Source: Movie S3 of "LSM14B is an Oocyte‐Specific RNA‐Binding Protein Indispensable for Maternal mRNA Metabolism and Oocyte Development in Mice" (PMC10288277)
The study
The authors catalogue RNA-binding proteins in mouse oocytes, then examine one of them, LSM14B, using knockout mice and by identifying the mRNAs and proteins it binds. They also express tagged mouse LSM14B in cultured cells and oocytes to look at the granules it forms.

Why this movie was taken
It is a photobleaching (FRAP) test in a live human HEK293 cell (HEK293T in the methods), transfected about 24 h earlier with mouse LSM14B tagged with the red fluorescent protein mKate. Red shows LSM14B-mKate; the authors call the bright spots P-body-like puncta. Single panel, confocal microscope. A rectangular region containing puncta was bleached with the laser; the white box probably marks it, though the legend does not say so. By the methods, two images were taken before bleaching, then one every 2 s. The printed clock runs from 000 to 128 sec. Scale bar 5 µm.

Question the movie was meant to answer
After bleaching, what happens over time to the LSM14B-mKate signal and to the shape of the puncta in the bleached region?

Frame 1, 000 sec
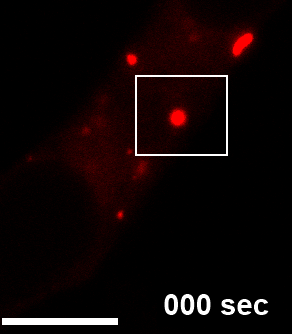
The LSM14B-mKate in this HEK293 cell is split between a dilute cytoplasmic pool and dense puncta, and it appears not yet to have been bleached, since the punctum inside the box is still intensely fluorescent. LSM14-family proteins are known from other work to bind mRNA and partners such as the helicase DDX6 and 4E-T, helping to hold transcripts untranslated. Their many weak contacts with RNA and protein promote condensation into P-bodies, which have no membrane and can exchange molecules with the cytosol.

Here the boxed punctum is round and about 0.7 µm across, as expected if surface tension shapes a liquid-like body, although a static round shape does not prove fluidity. Another large punctum is elongated, perhaps from fusion, clustering or a less fluid state, and smaller ones are scattered through the cytoplasm. The large dark area bordered by faint cytoplasmic signal is probably the nucleus, from which LSM14B is largely excluded. Overexpression may enlarge these bodies.

Bleaching will destroy mKate fluorescence without necessarily removing the protein. Returning signal would then mean that unbleached LSM14B has entered from outside, while persistent darkness would suggest tightly held molecules. The brightest cores look saturated, so small differences in their LSM14B content could be hidden.

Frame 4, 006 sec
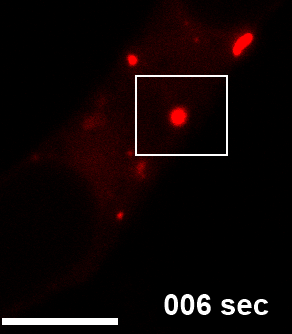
The LSM14B condensates are close to steady state, and the bleach has still not visibly occurred: the boxed punctum stays round and intensely fluorescent through 006 sec. That is longer than the two pre-bleach images given in the methods, so this recording probably followed a slightly different schedule. Exchange with the cytosol may already be under way, but balanced entry and exit of LSM14B-mKate would be invisible without bleaching, and saturation could hide small changes.

The large puncta hardly move, while some faint ones shift, including one beside the probable nucleus that travels about 0.2 µm. Others blur or sharpen, probably as they move through the focal plane. Small bodies may diffuse more freely, whereas larger ones are slowed by their size or by crowding and cytoskeletal contacts. The elongated punctum does not round up, but six seconds is too short to separate slow relaxation from a tethered, clustered or more solid body.

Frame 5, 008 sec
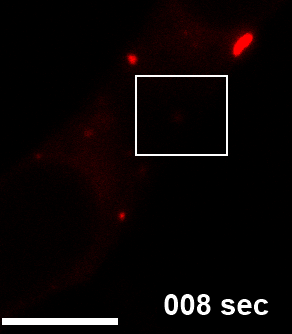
The bleach has now erased at least nine-tenths of the mKate fluorescence from the boxed condensate, between 006 and 008 sec, which supports reading the box as the bleached region. The LSM14B itself has probably not left: a faint remnant sits exactly where the punctum was, so the body most likely persists with mostly dark molecules. That remnant could be incompletely bleached protein or the first fluorescent LSM14B to enter, and one frame cannot separate these. Its outline is now too dim to judge shape.

The dilute pool falls to about a fifth of its starting level inside the box and by roughly a third in much of the cytoplasm outside it, but less in the thin strip on the far side of the nucleus. Soluble LSM14B probably diffused through the laser zone during the bleach, with some stray bleaching. The nucleus hardly dims and the elongated punctum keeps its size, so focal drift does not explain the loss. A dense body just outside the box, on its nuclear side, loses about three-quarters of its signal, and the round punctum dims too, so bleaching reached beyond the drawn edge. Fluorescent LSM14B remains to report exchange, but from a depleted pool, so even complete exchange could not restore the starting level.

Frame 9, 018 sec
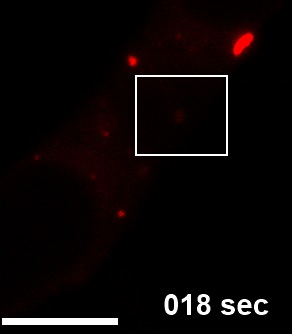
The bleached condensate is already exchanging LSM14B with its surroundings, but slowly. In the ten seconds after the bleach its mKate signal rises frame by frame to about one and a half times its post-bleach level, in almost the same place, yet it is still at most about 7–11% of the saturated starting signal. A leftover unbleached fraction alone would not brighten, so fluorescent LSM14B is probably entering. The dilute pool inside the box refills at the same time, from about a fifth to a third of its starting level, which makes focal drift a weaker explanation. A small free protein would cross the 4 µm box within seconds, so even this cytosolic LSM14B is slow, perhaps because it travels in large mRNA–protein complexes. The body is a blurred, roughly round spot, too dim to judge its shape.

The small bodies are more mobile: one in the cytoplasm beside the box moves about 0.7 µm toward it, mostly before 015 sec, then pauses, perhaps through brief motor transport or diffusion with transient tethering. Another becomes visible near the nucleus, probably by entering focus. The elongated punctum keeps its shape, which still argues against rapid rounding.

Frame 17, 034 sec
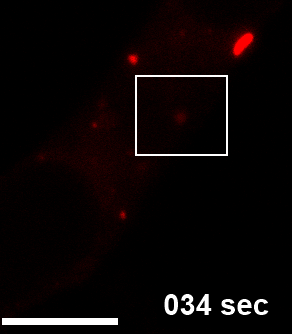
The bleached condensate keeps taking up fluorescent LSM14B. By 034 sec, 26 seconds after the bleach, its mKate signal is about 1.7 times that at 018 sec and forms a clearer round spot in nearly the same place, but it is still below a fifth of its starting level. The gain builds with no sudden jump, and no neighbouring punctum merges with it, so molecule-by-molecule exchange with the cytosol is more likely than fusion. The spot brightens across its whole width with no bright rim, though it is too small to exclude edge-first entry. Because the pre-bleach core was saturated, the recovered fraction is probably even smaller than it looks.

The dilute pool inside the box has climbed to over 40% of its starting level while the thin cytoplasm on the far side of the nucleus dims further. The soluble pool is therefore probably mixing, with unbleached LSM14B entering the box and dark molecules spreading out. The condensate lags behind this pool, which points to slow binding and release within it.

The small body beside the box now moves about 0.6 µm away from it, partly in a step after 032 sec. This reversal favours confined diffusion or intermittent tethering over sustained directed transport. The elongated punctum still does not round up.

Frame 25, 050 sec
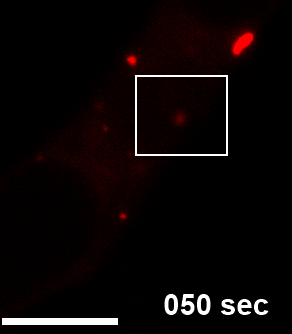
The bleached condensate is still steadily replacing dark LSM14B with fluorescent molecules. By 050 sec, 42 seconds after the bleach, its mKate signal has gained about another third over 034 sec, well beyond its frame-to-frame flicker, and the core stands out better. It remains at no more than about 16–26% of the saturated starting signal. The dilute pool inside the box, by contrast, has risen only slightly and is slowing as it nears the depleted level outside. Supply through the cytosol is therefore becoming less limiting, and slow exchange at the body is more likely, probably because LSM14B is held by multiple contacts with RNA and partner proteins. No plateau has been reached. The body holds its position and a roughly round outline, consistent with a scaffold that outlasts the bleach.

The small body beside the box reverses again, moving about 0.5 µm back toward it, mostly before 042 sec, which further supports confined or tethered motion. A blurred second body overlaps it in projection by 044–048 sec, but they separate again, so no merger follows. The elongated punctum remains rod-like, so any rounding is slow or prevented by tethering, clustering or stiffness.

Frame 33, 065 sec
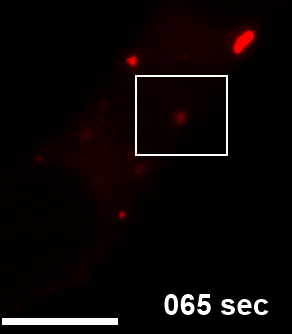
The bleached condensate goes on replacing dark LSM14B with fluorescent molecules, now somewhat more slowly. By 065 sec, 57 seconds after the bleach, its mKate spot is about a fifth brighter than at 050 sec, a gradual gain beyond the frame-to-frame flicker. Even so, at least two-thirds of the saturated starting signal has not returned. The small punctum beside the probable nucleus, which is dim enough to escape heavy saturation, keeps roughly steady brightness, so bleaching by imaging alone probably does not explain the weak recovery. The dilute pool in the box is nearly level at about half its starting brightness while the condensate still climbs, which supports slow binding and release within the body. The condensate stays roughly round and in place.

The dense body just outside the box that dimmed at the bleach also begins to regain signal, so slow refilling is not peculiar to one condensate. In the cytoplasm nearby, the sharp small body dims after 052 sec but a faint spot persists close to its place, while a blurred neighbour moves off. These are therefore probably two bodies that overlapped and parted without fusing. The elongated punctum remains rod-like, with no visible relaxation.

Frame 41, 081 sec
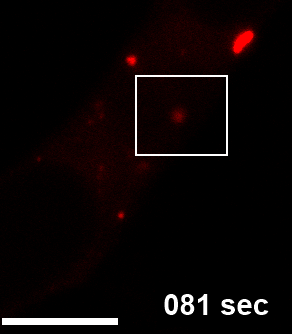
The bleached condensate keeps exchanging LSM14B slowly. Its mKate signal at 081 sec, 73 seconds after the bleach, is a further 10–20% above 065 sec, a small rise that persists over successive frames, and it remains at no more than about a third of its starting level. The dilute pool in the box hardly changes over the same interval, so the condensate is drawing fluorescent LSM14B from a nearly steady pool rather than simply following its return. Slow turnover of molecules held within the body is the likelier limit on its rate, while the depleted pool lowers the level it can reach. No plateau is evident. The body stays roughly round, shifting only about 0.1 µm.

Small bodies remain much more mobile. In the cytoplasm between the box and the cell edge, the blurred body sharpens by 071 sec, probably entering focus, then moves about 0.4 µm between 071 and 075 sec toward two faint neighbours. The 073 sec image repeats that of 071 sec, so the move could have taken up to four seconds. The three stay separate through 081 sec, so proximity alone does not make them fuse within several seconds. Brief motor transport or release from a tether could explain the step. The elongated punctum still does not round up.

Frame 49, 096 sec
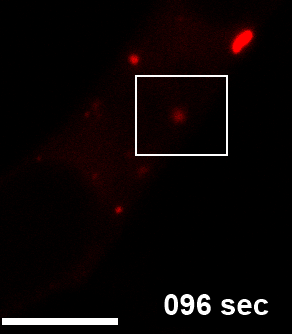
The bleached condensate is still replacing dark LSM14B, though each gain is now small. At 096 sec, 88 seconds after the bleach, its mKate signal is roughly a tenth above 081 sec, with the rise visible only as a trend across frames, and it remains well below half of its starting level. The dilute pool in the box is almost steady, so long-lived contacts within the body probably set this slow pace. The body stays roughly round and in place, and the dense body just outside the box also continues to brighten.

Elsewhere, the punctum beside the probable nucleus holds nearly still until about 091 sec, then moves roughly 0.2 µm toward the box end of the cell. A fainter body next to the box shifts slightly the opposite way, so whole-cell drift does not explain both; local tethering and release probably does. Of the three small bodies that had come together near the cell edge, only two are clear at 096 sec. Loss of focus is as likely as fusion, since no merger is visible. The elongated punctum remains rod-like.

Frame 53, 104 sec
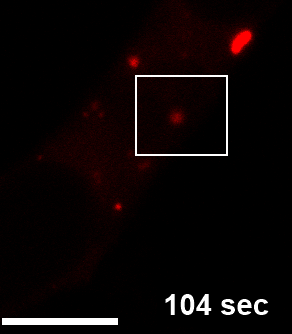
The bleached condensate gains at most a few percent more mKate signal by 104 sec, 96 seconds after the bleach, a change too small to separate from flicker over so short an interval. It fits the slowing uptake seen before, and the spot remains well below half its starting level, so most of its LSM14B still appears unreplaced. The body stays roughly round and shifts only about 0.1 µm.

The three small bodies near the cell edge are all distinct again from 098 sec and stay separate through 104 sec. The missing one at 096 sec had therefore probably dimmed or left focus, which argues against fusion. They have now been neighbours for over 20 seconds, so they may lack direct surface contact, be held apart by tethers, or be too stiff to merge readily. The punctum beside the probable nucleus creeps only about 0.15 µm further toward the box end of the cell, a slow drift that could reflect loose tethering or local flow. The elongated punctum still does not round up.

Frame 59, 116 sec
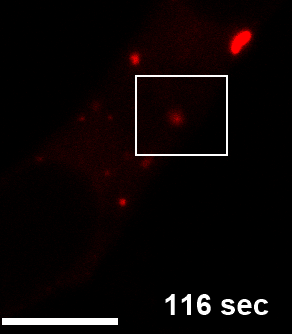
The bleached condensate is now close to levelling off: at 116 sec, 108 seconds after the bleach, its core mKate signal has been roughly flat since about 106–108 sec, although the signal summed over the whole body may still creep upward. By either measure it is no more than about 27–39% of the saturated starting signal. The dilute pool in the box has returned to nearly 60% of its own start, close to the depleted level outside, so pool depletion alone does not account for the missing signal. Much of the LSM14B is probably held in contacts that outlast the recording. The blurred, roughly round spot barely moves.

The three small bodies near the cell edge remain distinct, and two now part. Their spacing grows from about 0.6 to 1.2 µm, mostly between 108 and 112 sec, while the third hardly moves. This strengthens the case against fusion and against a rigid link holding the trio together; they were probably neighbours without lasting adhesion. Diffusion after release from tethers or brief motor transport could separate them, and the short movement cannot distinguish these.

The punctum beside the probable nucleus jitters, then ends about 0.25 µm nearer the box, partly in a step after 114 sec, consistent with loose confinement. The elongated punctum remains rod-like, so it still shows no relaxation toward a sphere.

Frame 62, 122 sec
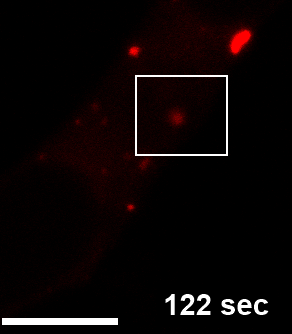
The bleached condensate remains in its near-plateau: at 122 sec, 114 seconds after the bleach, its mKate signal is within recent flicker and far below the starting level. It stays roughly round and in place, so its scaffold appears stable while most of its LSM14B remains unreplaced, with long-lived binding still the likeliest reason.

The unbleached condensates are not all firmly anchored. After 118 sec the round punctum just outside the box moves about 0.4 µm away from it, and the punctum beside the probable nucleus moves about 0.4 µm toward the cell edge. Their different directions, with the bleached body still, rule out whole-cell drift. Release from a tether, local cytoplasmic flow or brief motor transport could each explain it.

The trio near the cell edge shifts slightly without fusing, and the elongated punctum shows no clear rounding.

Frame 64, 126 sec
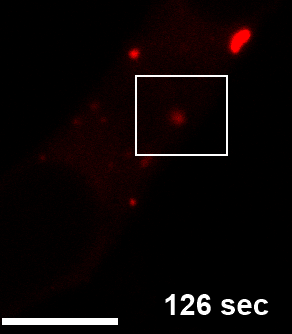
The bleached condensate is still in its near-plateau: at 126 sec, 118 seconds after the bleach, its mKate signal is within recent flicker and far below the starting level. The spot stays roughly round and shifts less than 0.1 µm. The dilute pool around it has regained nearly 60% of its starting brightness, about the same as the depleted cytosol outside the box, whereas the condensate's summed signal has regained at most about 27%. The depleted pool therefore limits the recovery but probably does not explain all of it. Slow, incomplete refilling fits partly exchangeable LSM14B within a more stably bound network, although exchange that is merely very slow would look similar over two minutes.

The unbleached bodies now partly retrace their earlier steps. The punctum beside the probable nucleus moves about 0.25 µm toward the box in two similar steps, and the round punctum just outside the box returns about 0.1 µm toward it. These reversals favour confined motion on loose tethers or in a crowded cytoplasm over outright release or sustained transport, although so few steps cannot settle it.

The trio near the cell edge stays separate, and the elongated punctum keeps its shape.

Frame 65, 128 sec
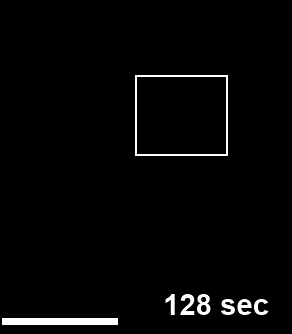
The LSM14B condensates almost certainly did not change as this frame implies: at 128 sec all mKate signal is absent, from the saturated elongated punctum to the dilute cytoplasmic pool, while the box and clock remain. Dissolving condensates would release LSM14B into the cytosol and brighten it, and a second localized bleach would spare distant bodies, so an empty final frame is the likeliest explanation. It says nothing about exchange or shape.

The last usable evidence is therefore 126 sec, 118 seconds after the bleach. By then the bleached condensate had regained only part of its LSM14B-mKate signal, through a gradual climb that continued past 065 sec and slowed to near-level by about 108 sec. It persisted as a roughly round, nearly stationary spot. The cytosolic pool in the box recovered faster and further, so slow turnover within the condensate, perhaps with a long-lived bound fraction, probably explains much of the shortfall, while depletion of the pool lowers the ceiling. The elongated punctum never visibly rounded, and no fusion was seen, so rapid liquid-like behaviour is not demonstrated here.

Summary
In this HEK293 cell, LSM14B-mKate is divided between a dilute cytoplasmic pool and dense P-body-like condensates, and is low in the probable nucleus. From other work, the related LSM14A binds 4E-T in a network that includes DDX6 and supports P-body assembly [PMC5291280]. Through 006 sec the boxed condensate is round and brightly fluorescent. Between 006 and 008 sec the laser removes at least nine-tenths of its mKate signal, and the dilute pool also drops, to about a fifth inside the box and by roughly a third in much of the cytoplasm beyond it. Fluorescent LSM14B then enters gradually: the spot brightens steadily through 018, 034, 050, 065, 081 and 096 sec and is nearly level from about 108 sec. At 126 sec its summed signal is at most about 27% of the start, in nearly the same place. The dilute pool in the box refills faster (half-time about 17 sec, against roughly 50–70 sec for the condensate) and further, to nearly 60%. Slow turnover within the body, perhaps with a long-lived bound fraction, probably limits recovery, and the depleted pool lowers its ceiling. In yeast, proteins most concentrated in P-bodies likewise tend to exchange more slowly [PMC7373430]. Small bodies wander, approach and part without visible fusion, and the elongated one never rounds up. The empty frame at 128 sec is probably not biological.

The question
The movie answers this partly. After the bleach at 006–008 sec, the LSM14B-mKate signal returns gradually and incompletely at the site of the original punctum (compare 008, 034, 065, 096 and 126 sec). More than a third of the gain comes after 065 sec, and the core levels only near the end. This indicates slow exchange with the surroundings and no full recovery within two minutes. The punctum was round at 000 sec, too dim to judge just after the bleach, and reappears as a blurred, roughly round spot that brightens without visible fusion, splitting or a bright rim. The recovered fraction is an upper limit because the pre-bleach core is saturated, which also prevents a fair comparison of size. The rate and true plateau remain uncertain because the pool was depleted, focus may shift, and only one boxed condensate was followed.

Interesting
1. The elongated condensate stays rod-like through 126 sec, about 1.2 µm long throughout, with a slightly concave flank. It could be stiff, tethered, or two docked bodies. The persistence is clear; the cause is uncertain, since saturation hides internal structure. Unsaturated super-resolution imaging and bleaching one half would test this.

2. Three small bodies near the cell edge come together by about 075 sec, and two part at 108–112 sec without fusing. They may lack surface contact or resist coalescence. I am fairly confident that no merger is visible, but depth is unresolved. Fast 3D imaging, with 1,6-hexanediol treatment as an imperfect probe, could help.

3. A dense body just outside the box also loses about three-quarters of its signal at the bleach, changes little until about 050 sec, then slowly brightens to roughly half its start by 110–120 sec. It suggests that slow exchange is shared by more than one condensate. The loss and regain are clear, but its small movements and focus make the rate uncertain. Bleaching several bodies of different sizes, unsaturated and corrected for the dilute pool, would test this.

